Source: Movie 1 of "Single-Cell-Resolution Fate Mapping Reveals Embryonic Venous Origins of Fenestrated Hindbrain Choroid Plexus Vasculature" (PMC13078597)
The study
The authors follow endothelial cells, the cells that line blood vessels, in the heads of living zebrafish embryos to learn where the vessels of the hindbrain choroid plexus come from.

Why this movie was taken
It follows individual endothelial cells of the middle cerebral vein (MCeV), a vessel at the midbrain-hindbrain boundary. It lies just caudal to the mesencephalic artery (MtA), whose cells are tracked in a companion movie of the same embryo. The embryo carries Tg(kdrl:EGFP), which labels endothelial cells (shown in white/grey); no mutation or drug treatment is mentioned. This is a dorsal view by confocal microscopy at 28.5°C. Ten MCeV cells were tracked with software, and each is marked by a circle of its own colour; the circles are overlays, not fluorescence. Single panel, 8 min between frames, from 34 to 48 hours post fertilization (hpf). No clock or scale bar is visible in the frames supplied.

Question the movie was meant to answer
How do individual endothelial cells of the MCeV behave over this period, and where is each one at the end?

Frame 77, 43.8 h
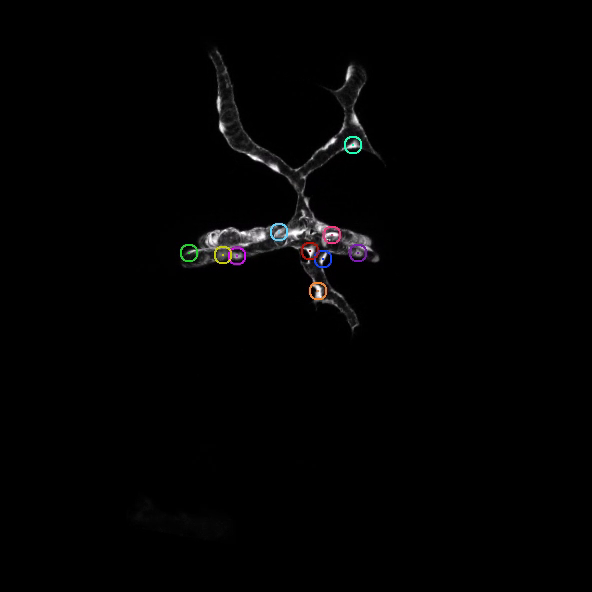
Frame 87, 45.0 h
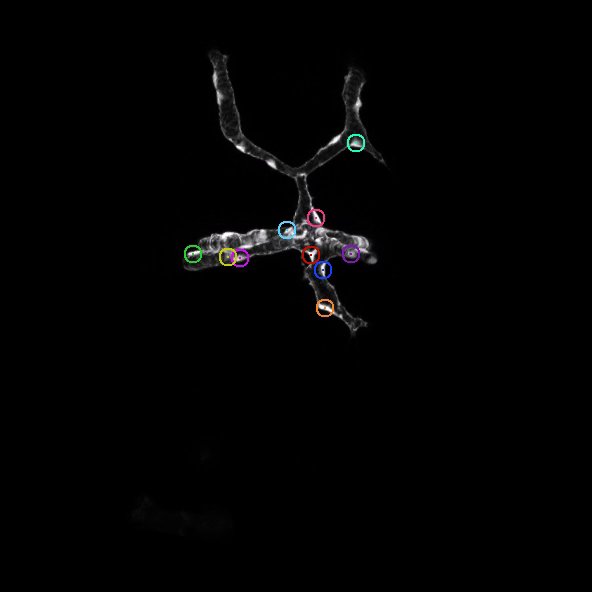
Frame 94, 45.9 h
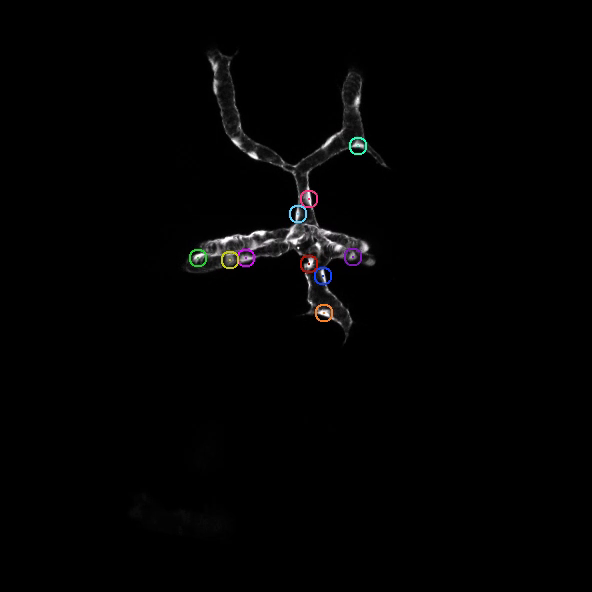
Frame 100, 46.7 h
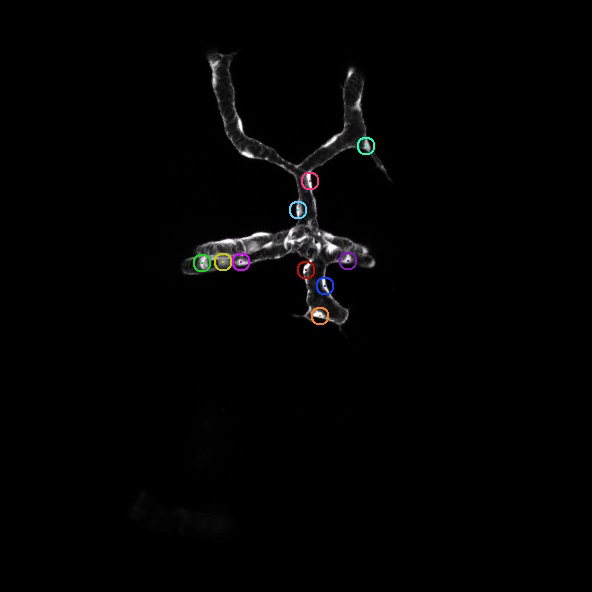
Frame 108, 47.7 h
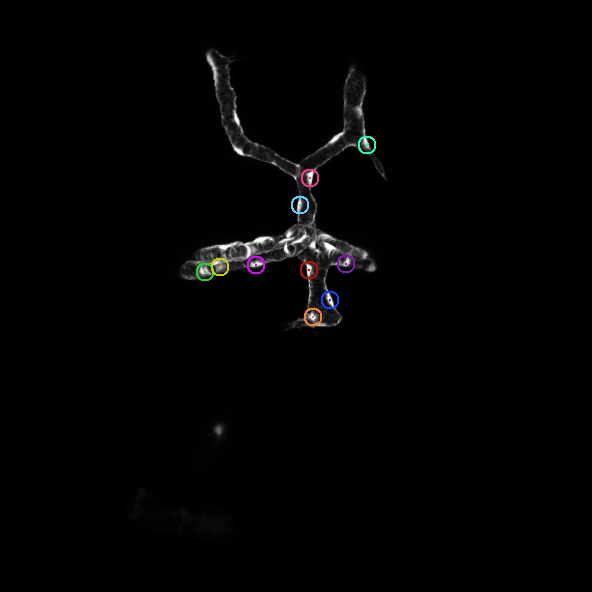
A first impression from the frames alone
The constriction appears to travel rostrally through the fork instead of simply reopening in place. Frames: the midline vessel is narrowest partway up at about 43.1-43.5 h. The narrow point lies closer to the fork at 44.3 h and at the fork near 44.8-45.0 h. By about 45.6-46.7 h the midline vessel is open, but the root of one rostral branch is thin next to the fork; it looks wider again by 48 h. Bright untracked cell bodies in that branch also shift away from the fork. Inference: the neck may be a cell-poor zone between endothelium moving on and endothelium arriving from the MCeV, so local calibre would follow cell supply. This adds to the notes, which treat the neck as a local collapse and rescue. Established: low flow can also collapse and prune vessels, and a moving low-flow segment is not excluded.

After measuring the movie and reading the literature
A pinch point moves along a living vessel
In one zebrafish embryo, a narrow waist in a brain vessel moved up to a fork and was followed by narrowing that spread out along one branch, after vessel-lining cells had moved on, and the vessel then reopened instead of breaking; what drove this was not tested.

The cause is untested: no junction, nuclear or flow label exists in these files, and the passage through the fork was seen once, in one embryo.

Between about 42 and 48 hpf the short stalk joining the MCeV/MtA to the rostral fork nearly closes and reopens. The first reader thought the pinch moved on through the fork. Measured on the same recording with circles on other cells, each step described is there. The stalk thins from about 25 to 10 px, and its walls merge at f79-80. The waist stays at one height for about an hour, then its bright node moves some 16 px to the fork in about 45 min (f81-86), while the MCeV drifts the opposite way. It becomes a bar across the stalk's mouth. From f91 a wide-to-thin step moves out along the left branch, whose root re-widens at f104-105. Minimum width comes progressively later from stalk to left branch at three of four thresholds.

Some measurements go against one travelling pinch. The width map shows two troughs separated by a junction that can never measure narrow; the left branch was thin before the stalk pinched; the right root thinned too; and distant segments lost about a fifth of their width at f81-93. Continuity rests mainly on the frame-by-frame images.

Does calibre follow cell supply? Only half of this holds. Thinning followed departure of cell bodies in 3 of 3 segments, but at half-recovery 0 of 4 segments had an arriving body inside. Width correlates with distance from bodies in some tests, is within chance in the left branch in one, and vanishes in the midline once frame means are removed. A moving boundary between departing and arriving cells, with the tube reopening behind it, fits best, at about even odds; falling flow is a serious rival or partner.

In a different embryo, Movie 3 shows a thin zone in the caudal sprout between a departing tip cluster and an advancing wide tube. That is related, not a repeat of the fork passage.

The passages of the source paper searched do not describe this, and Fig 4's stills skip it. Nearest is PMC4401649, with cell exit and lumens that collapse and reform; PMC6294260 has venous cells displacing arterial ones, and PMC3419171 flow-led pruning. What is left is a waist that shifts to a fork and is rescued: a new case of a known kind.

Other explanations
1. Low flow or pressure collapse, with flow switching between branches (about 33% as main cause). For: at f81-93 the rest of the tree also narrows (left distal 23 to 18 px, right s60-78 from 27 at f63 to 21 px); segments reopen before bodies enter; published midbrain pruning has flow falling before diameter. Against: the narrowing is ordered along the vessel and is a focal node. Flow is not recorded; wall scalloping as a stand-in was uninformative. It may act together with hand-over.
2. Two or more independent narrowings, stalk and left root (about 15%). For: left branch thin before the stalk pinched, midline trough nearly fixed for an hour, and two troughs in the map, which is partly what the first reader said would refute travel. Against: frame-by-frame continuity from node to bar to left-branch step.
3. Tilt, focus or projection artefact (about 2%). Median in-vessel signal stays 26-32, walls stay sharp, drift goes the other way. Original z-stacks are not available.
Abortive pruning is a description compatible with 1 or with the best explanation: no disconnection by 48 h.

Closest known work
Nearest: PMC4401649 (passages read): cells leave a pruning segment, which becomes unicellular and collapses; in anastomosis and regression the lumen collapses and reforms in rapid succession under intermittent flow. Same: cell exit, thinning, reversible collapse. Left as new: the waist shifting along the vessel to a fork, the narrowing continuing into a branch, and no disconnection by 48 h.
PMC6294260 (passages read): venous cells migrate against flow into trunk vessels and displace arterial cells. Same: one cohort leaves as another enters. Differs: no travelling constriction in passages read.
PMC3419171 (passages read): midbrain pruning by lateral migration, irreversible flow drop before narrowing. Differs: ends in elimination.
PMC8918813 (passages read): vein-to-artery migration gives regular calibre. Differs: perturbation study, no moving neck.
PMC4401640 and PMC3795766, passages read: focal stenosis or unicellular tube, then detachment.
PMC13723401 and PMC8318303: abstract openings only, not opened.

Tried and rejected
Wall scalloping as a flow stand-in did not separate states. Simple row widths split at the fork bar in f88-90, so path-based distance-transform width and a filled-row measure were used. Threshold 24 breaks the timing order. Rank p-values for timing discarded for autocorrelation. Body-supply control of reopening: not supported (0 of 4 segments; midline r=0.00 after removing frame means; left branch -0.32 within chance before it). Movie 2 rejected as a replicate. The break at the right branch root in Movie 3 not used, because patchy Kaede labelling could hide a cell.

